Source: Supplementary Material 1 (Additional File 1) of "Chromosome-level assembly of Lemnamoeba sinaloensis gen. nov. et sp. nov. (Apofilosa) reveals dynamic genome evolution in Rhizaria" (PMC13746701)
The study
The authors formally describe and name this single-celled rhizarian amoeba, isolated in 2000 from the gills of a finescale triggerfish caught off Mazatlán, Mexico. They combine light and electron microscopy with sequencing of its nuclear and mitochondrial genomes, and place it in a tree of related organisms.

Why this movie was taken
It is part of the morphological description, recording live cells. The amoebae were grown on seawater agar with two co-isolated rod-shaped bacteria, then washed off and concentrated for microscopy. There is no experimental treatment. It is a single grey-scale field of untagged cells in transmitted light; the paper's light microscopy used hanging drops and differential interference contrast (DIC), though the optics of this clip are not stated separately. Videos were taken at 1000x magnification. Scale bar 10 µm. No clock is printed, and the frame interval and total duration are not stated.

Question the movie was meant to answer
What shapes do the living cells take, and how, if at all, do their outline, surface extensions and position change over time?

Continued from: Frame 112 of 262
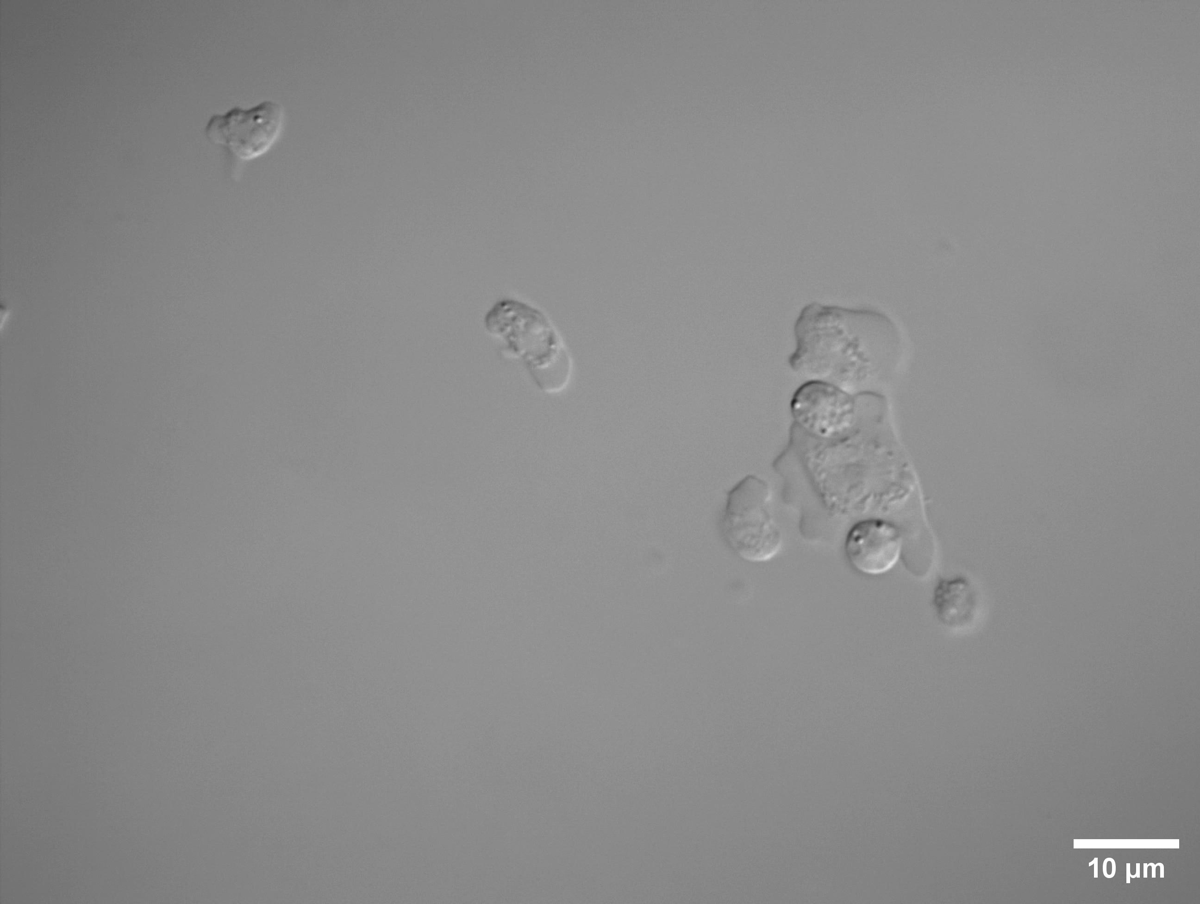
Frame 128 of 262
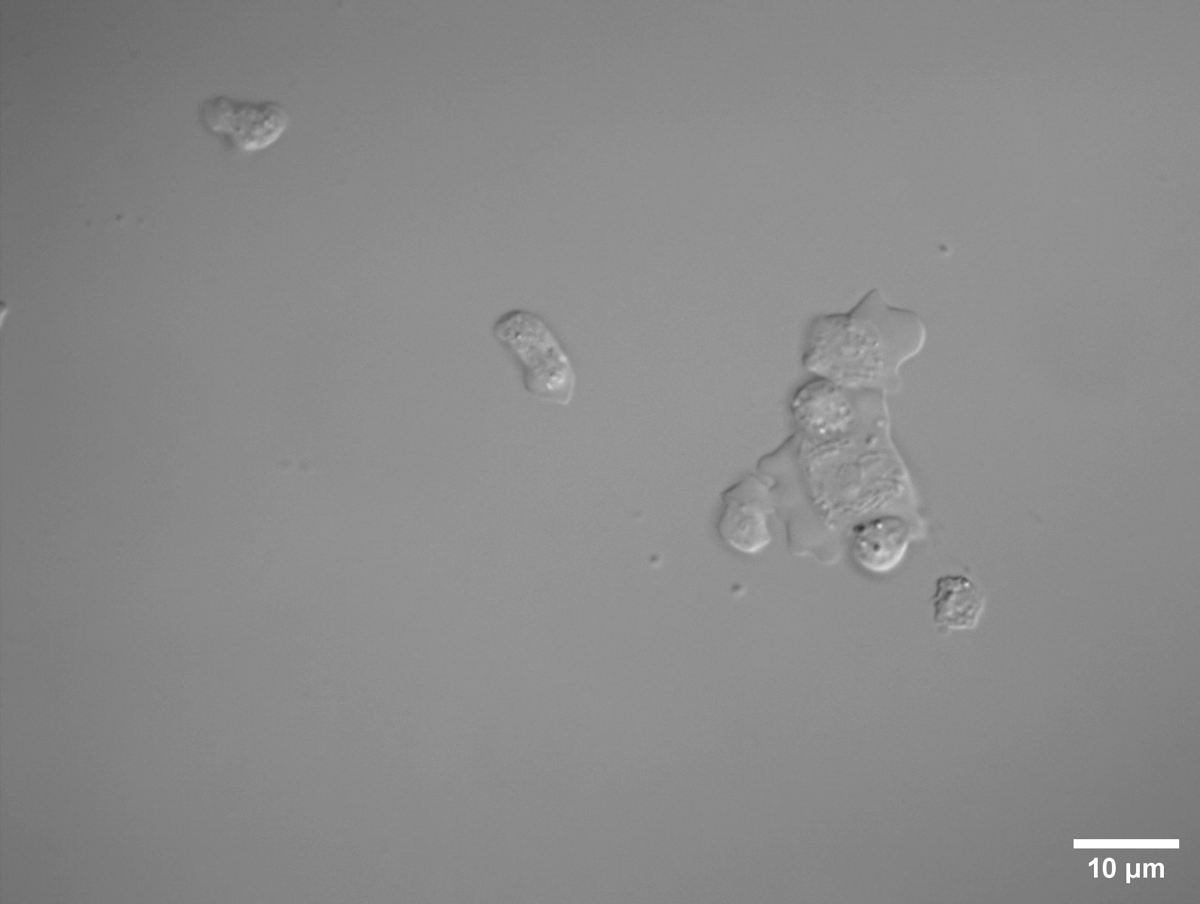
The flattened mass is swapping one adhesion for others. Its terminal strip pulls in by 3–4 µm, while the flank veil spreads 1–2 µm until it meets the small cell, and a lobed margin beside the lower round cell gains about 2 µm. A fine thread now runs from the withdrawn end to the granular compact cell. It is probably a retraction fibre left where the strip peeled away from that cell, though a thin pseudopod is possible, and a focal shift may have only just revealed it. The lower round cell has been pushed away from the strip until now; as the strip withdraws it stops and starts back, so the strip was probably what displaced it.

The central amoeba's broad sheet divides its advance, raising a pointed projection that grows steadily to about 1.5–2 µm beside a rounded lobe that extends about 2 µm. Local actin assembly probably shapes the point, so this cell's fronts switch between spiked and rounded forms.

The neighbour's hyaline cap fills with granules as its rear follows by about 1 µm, completing another step. The distant cell's fine process shortens to a stub.

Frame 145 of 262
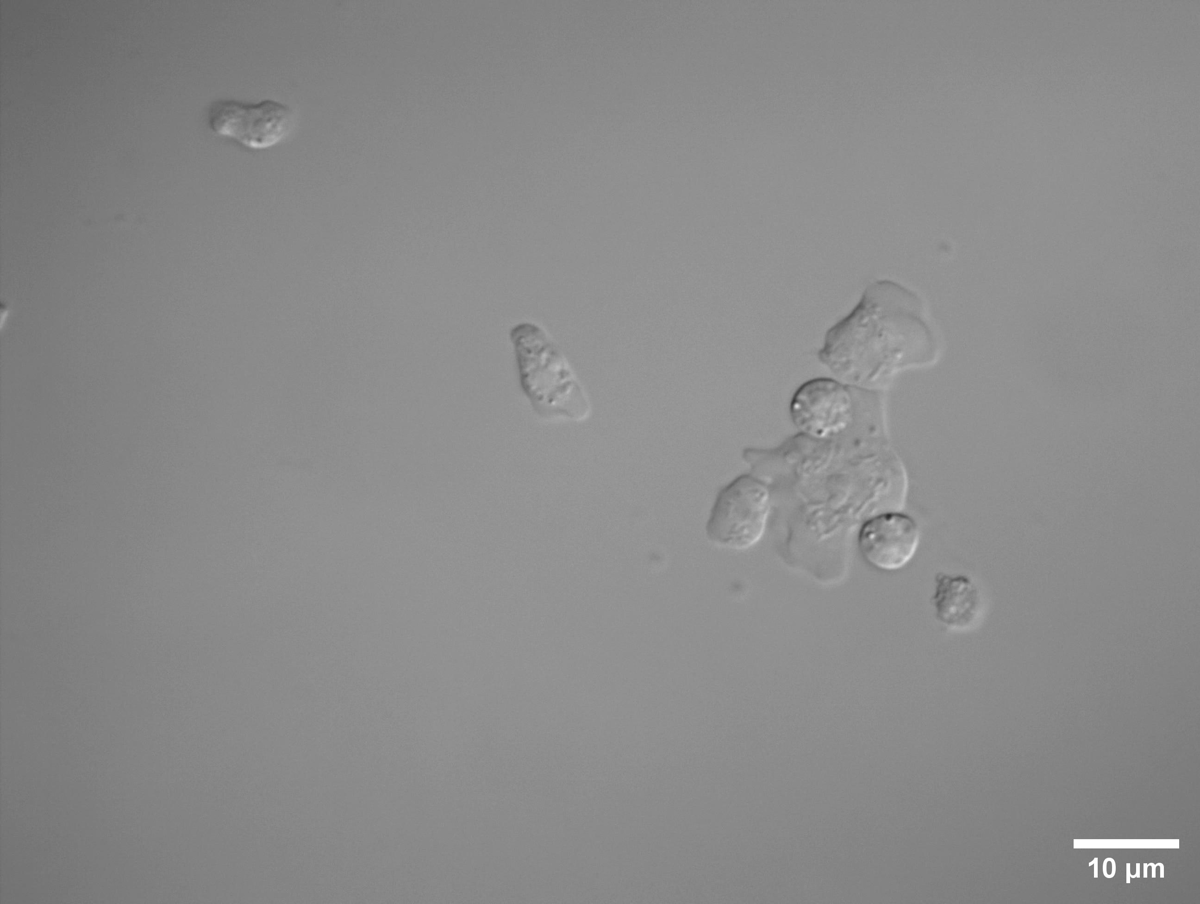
The flattened mass is repolarising: the end that carried the strip becomes a smooth, rounded flank, while the clear lobe beside the lower round cell broadens and advances about 2 µm. Granules that had formed a compact block loosen and spread toward this lobe, so cytoplasm is probably following the new front; the probable nucleus stays visible in the middle of the block. Its flank corner also lengthens by about 1.5 µm into a narrow finger. The thread to the granular cell is no longer visible, but a focal shift prevents me from saying that it broke or was resorbed.

The lower round cell moves back by about 1 µm while still touching the mass, so the spreading lobe and rounded flank probably push it from the other side.

The central amoeba's spike rounds into a broad lobe, and its granular body and rear follow by about 1.5–2 µm. That supports spikes as transient stages of a spreading front, probably through actin rearrangement. The neighbour advances about 2 µm behind a clear fan while its rear tapers to a knob. The small cell absorbs its lobe into an oval, granule-filled body, still touching the mass. The round cells stay spherical.

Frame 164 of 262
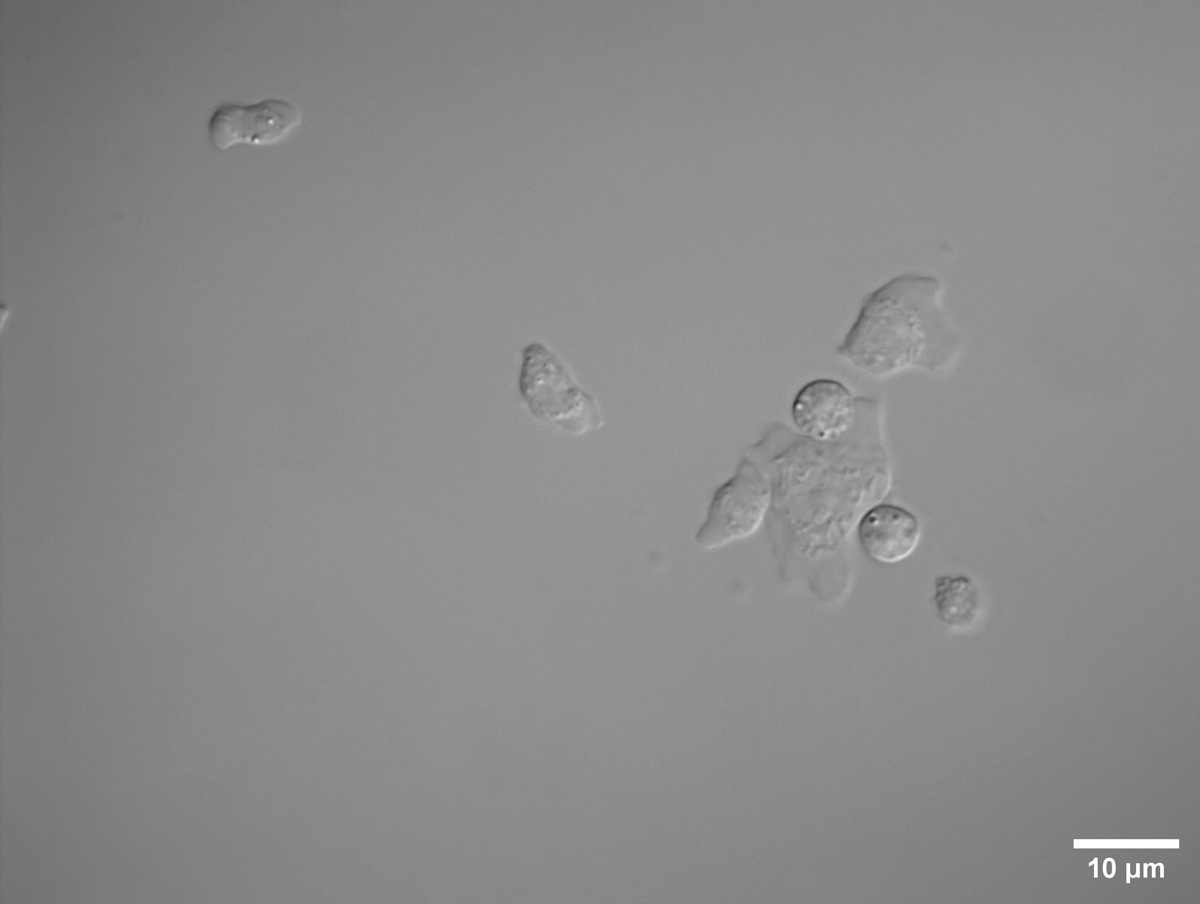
The central amoeba separates from its neighbours: its lower margin peels away from the upper round cell and the flattened mass, opening a gap with no bridge in focus. Any adhesion between them was too weak to stop a crawling cell, though fine fibres outside the focal plane could remain. Its rear corner follows by nearly 2 µm, and its paired front lobes merge into one clear sheet with a concave edge and a sharp corner, probably where adhesion or actin support is uneven.

The flattened mass consolidates its new polarity. The clear lobe narrows and extends about 2 µm, granules follow by a similar distance, and the opposite flank draws in by 1–1.5 µm. Its finger is absorbed into a broad bulge. The lower round cell shifts almost 1 µm while staying spherical, probably carried by the moving margin.

The small cell stretches from an oval into a spindle with a pointed free end. The neighbour's rear advances about 2 µm, slightly more than its narrowing front, so it shortens. The distant cell spreads a smoother lobe at one end but barely travels.

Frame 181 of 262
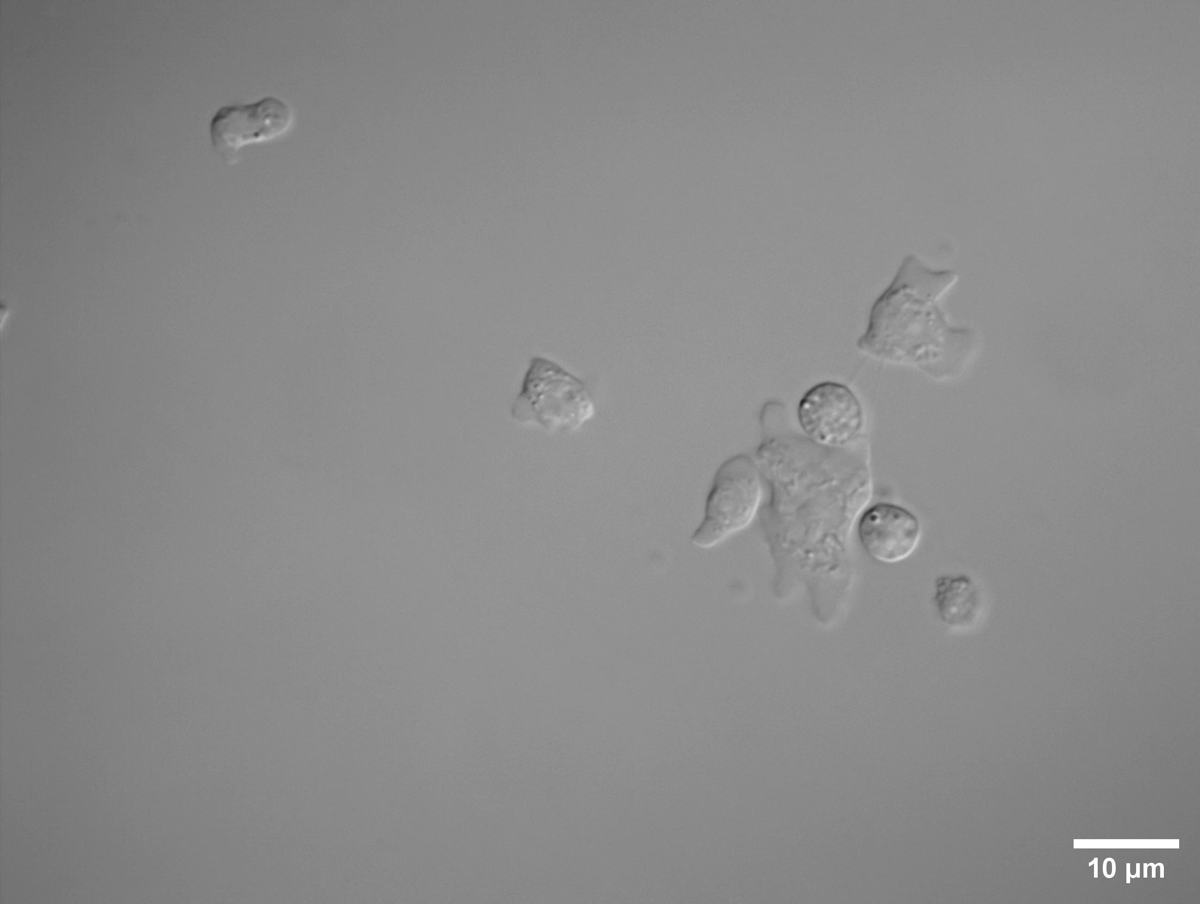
The central amoeba splits its front again: the concave sheet deepens into a cleft between a two-pointed lobe that advances about 2 µm and a rounded lobe, while the rear corner follows by nearly 2 µm. As the gap widens, fine threads come into view trailing from its rear margin toward the upper round cell and the flattened mass. They are probably retraction fibres drawn from the old contacts, so separation is not yet complete.

The flattened mass draws in its upper corner by about 3 µm and the adjoining flank by 1–2 µm as its lower lobe extends another 2 µm into a taper, with granules following. It also raises a blunt, clear finger on the other side of the upper round cell, so its polarity is not exclusive.

The neighbour stalls, withdrawing its clear front by about 1 µm and opening a clear corner on its flank, perhaps preparing to turn. The small cell loosens much of its contact with the mass and becomes club-shaped, with a rounded clear cap forming at its broad end. The distant cell extends a short, thin process.

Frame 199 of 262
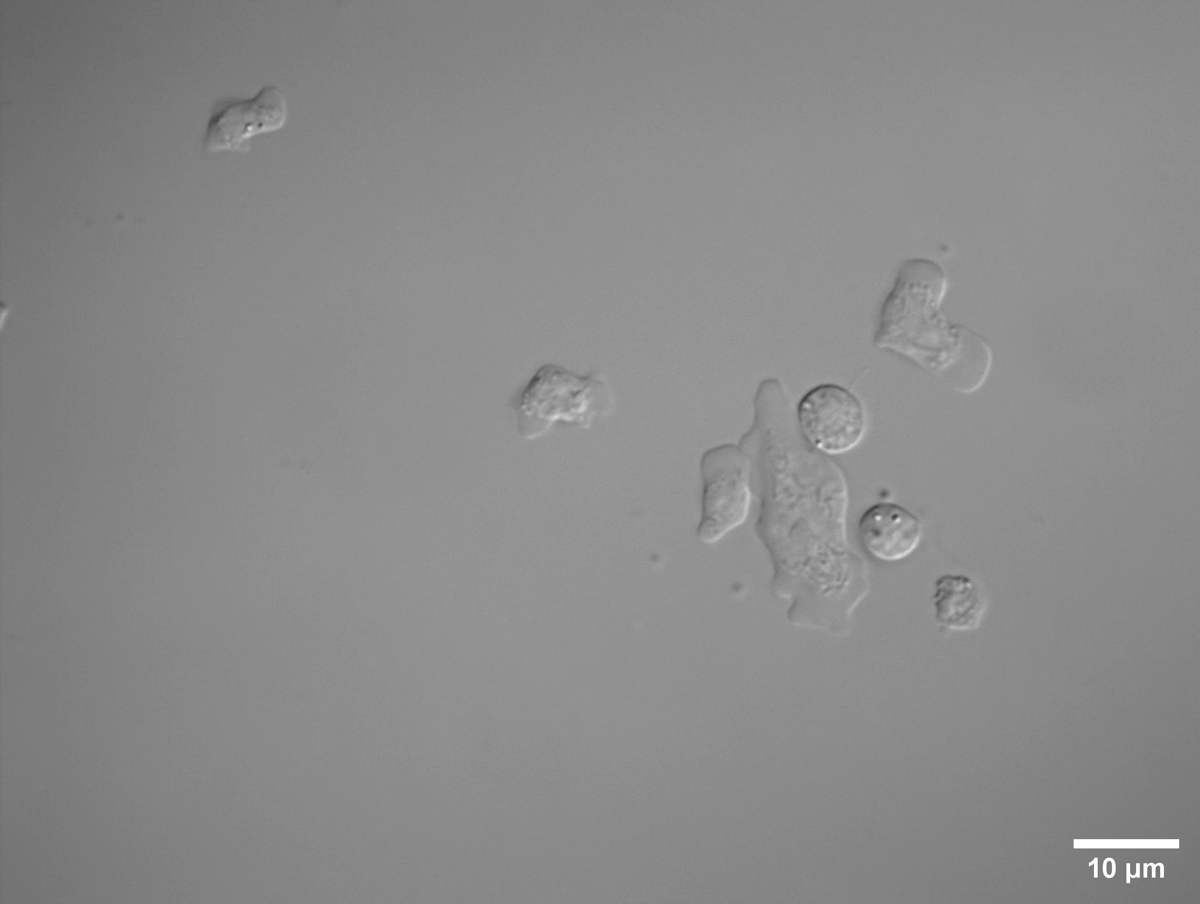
The flattened mass is stretching between two competing fronts. Its finger beside the upper round cell thickens and advances about 2 µm, while its lower taper becomes a broad, angular sheet with little net gain. Meanwhile the flank facing the lower round cell draws in by about 2 µm, opening a gap. The round cell stays put, so their contact was weak. Granules still gather toward the lower end, which suggests that this front continues to dominate.

The central amoeba becomes a V: its two-pointed lobe rounds off, the other lobe advances about 1.5 µm, and granules divide between them as the rear follows by a similar distance. A retraction thread remains attached to the upper round cell.

The small cell develops a wide clear margin opposite its shortening point, an apparent polarity reversal. The neighbour lowers its flank lobe by about 2 µm, supporting a turn, but a late focal shift partly reveals its other clear sheet. The distant cell bends its clear lobe upward and loses its thin process.

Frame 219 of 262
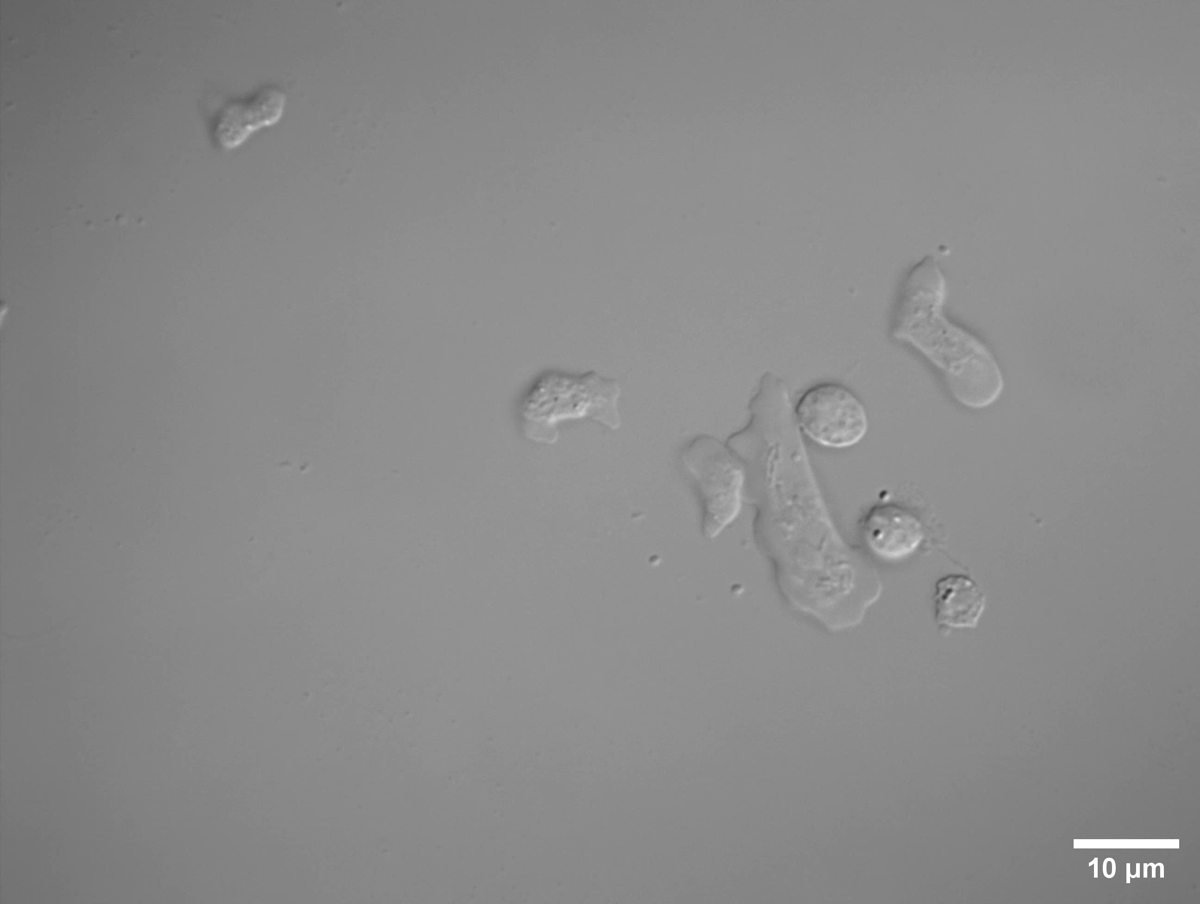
The central amoeba is resolving its divided front: one lobe wins and the other gives way. The winning lobe rounds into a smooth cap and advances about 1.5 µm as granules fill it, while its rival narrows to a point and the rear corner follows by nearly 2 µm. Limited cytoplasm, membrane or polarity signals could force this competition. In Dictyostelium, however, an extending pseudopod suppresses new ones but does not stop existing rivals, which halt according to their own size and age [PMC7725310], so the losing lobe may simply have stalled.

The flattened mass straightens and draws in the flank facing the round cells by up to 3 µm, while its lower sheet gains about 1.5 µm and a thin veil spreads toward the small cell. The small cell extends its clear margin nearly 2 µm away, supporting its reversal. The neighbour instead sharpens its older sheet into two points, so its turn is not settled.

The upper round cell becomes slightly oval, further evidence against a rigid wall. A shift toward the substrate reveals a fringe of short, fine strands, about 2–3 µm wide, on the free side of the lower round cell, and the thread to the granular cell, which therefore probably persisted. The fringe lies on ground the flattened mass once covered, so its strands could be retraction fibres that cell left behind, or thin pseudopodia of the round cell.

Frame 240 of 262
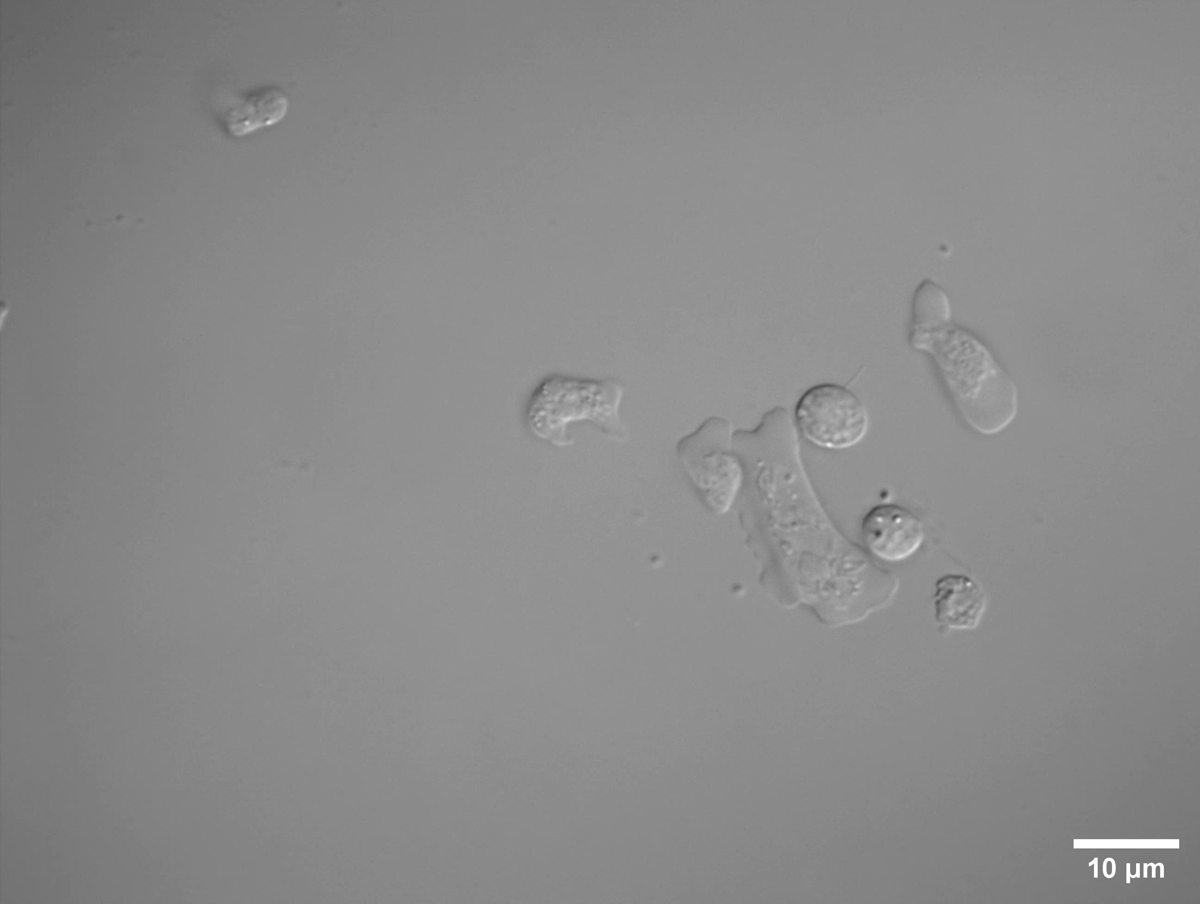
The central amoeba has settled its polarity, and its losing lobe is becoming a tail. The winning cap advances nearly 3 µm while the rival tip withdraws more than 2 µm. The shrinking lobe becomes granule-free and set off by a creased neck, so cytoplasm has probably been squeezed forward by cortical contraction. It resembles the cell's original rear knob, which suggests that such knobs can be failed fronts.

The flattened mass pulls in its end beside the upper round cell by about 3 µm as its opposite sheet curves 1–1.5 µm around the lower round cell. That end is now clearly a rear, though a ruffled veil along the outer flank keeps the front broad. The small cell completes its reversal: its clear front gains about 1.5 µm and its rear follows by over 2 µm. The neighbour barely travels. The distant cell shortens, with a blurred projection probably lifted off the focal plane.

A change of focus sharpens the granules and the thread on the upper round cell, so neither is necessarily new.

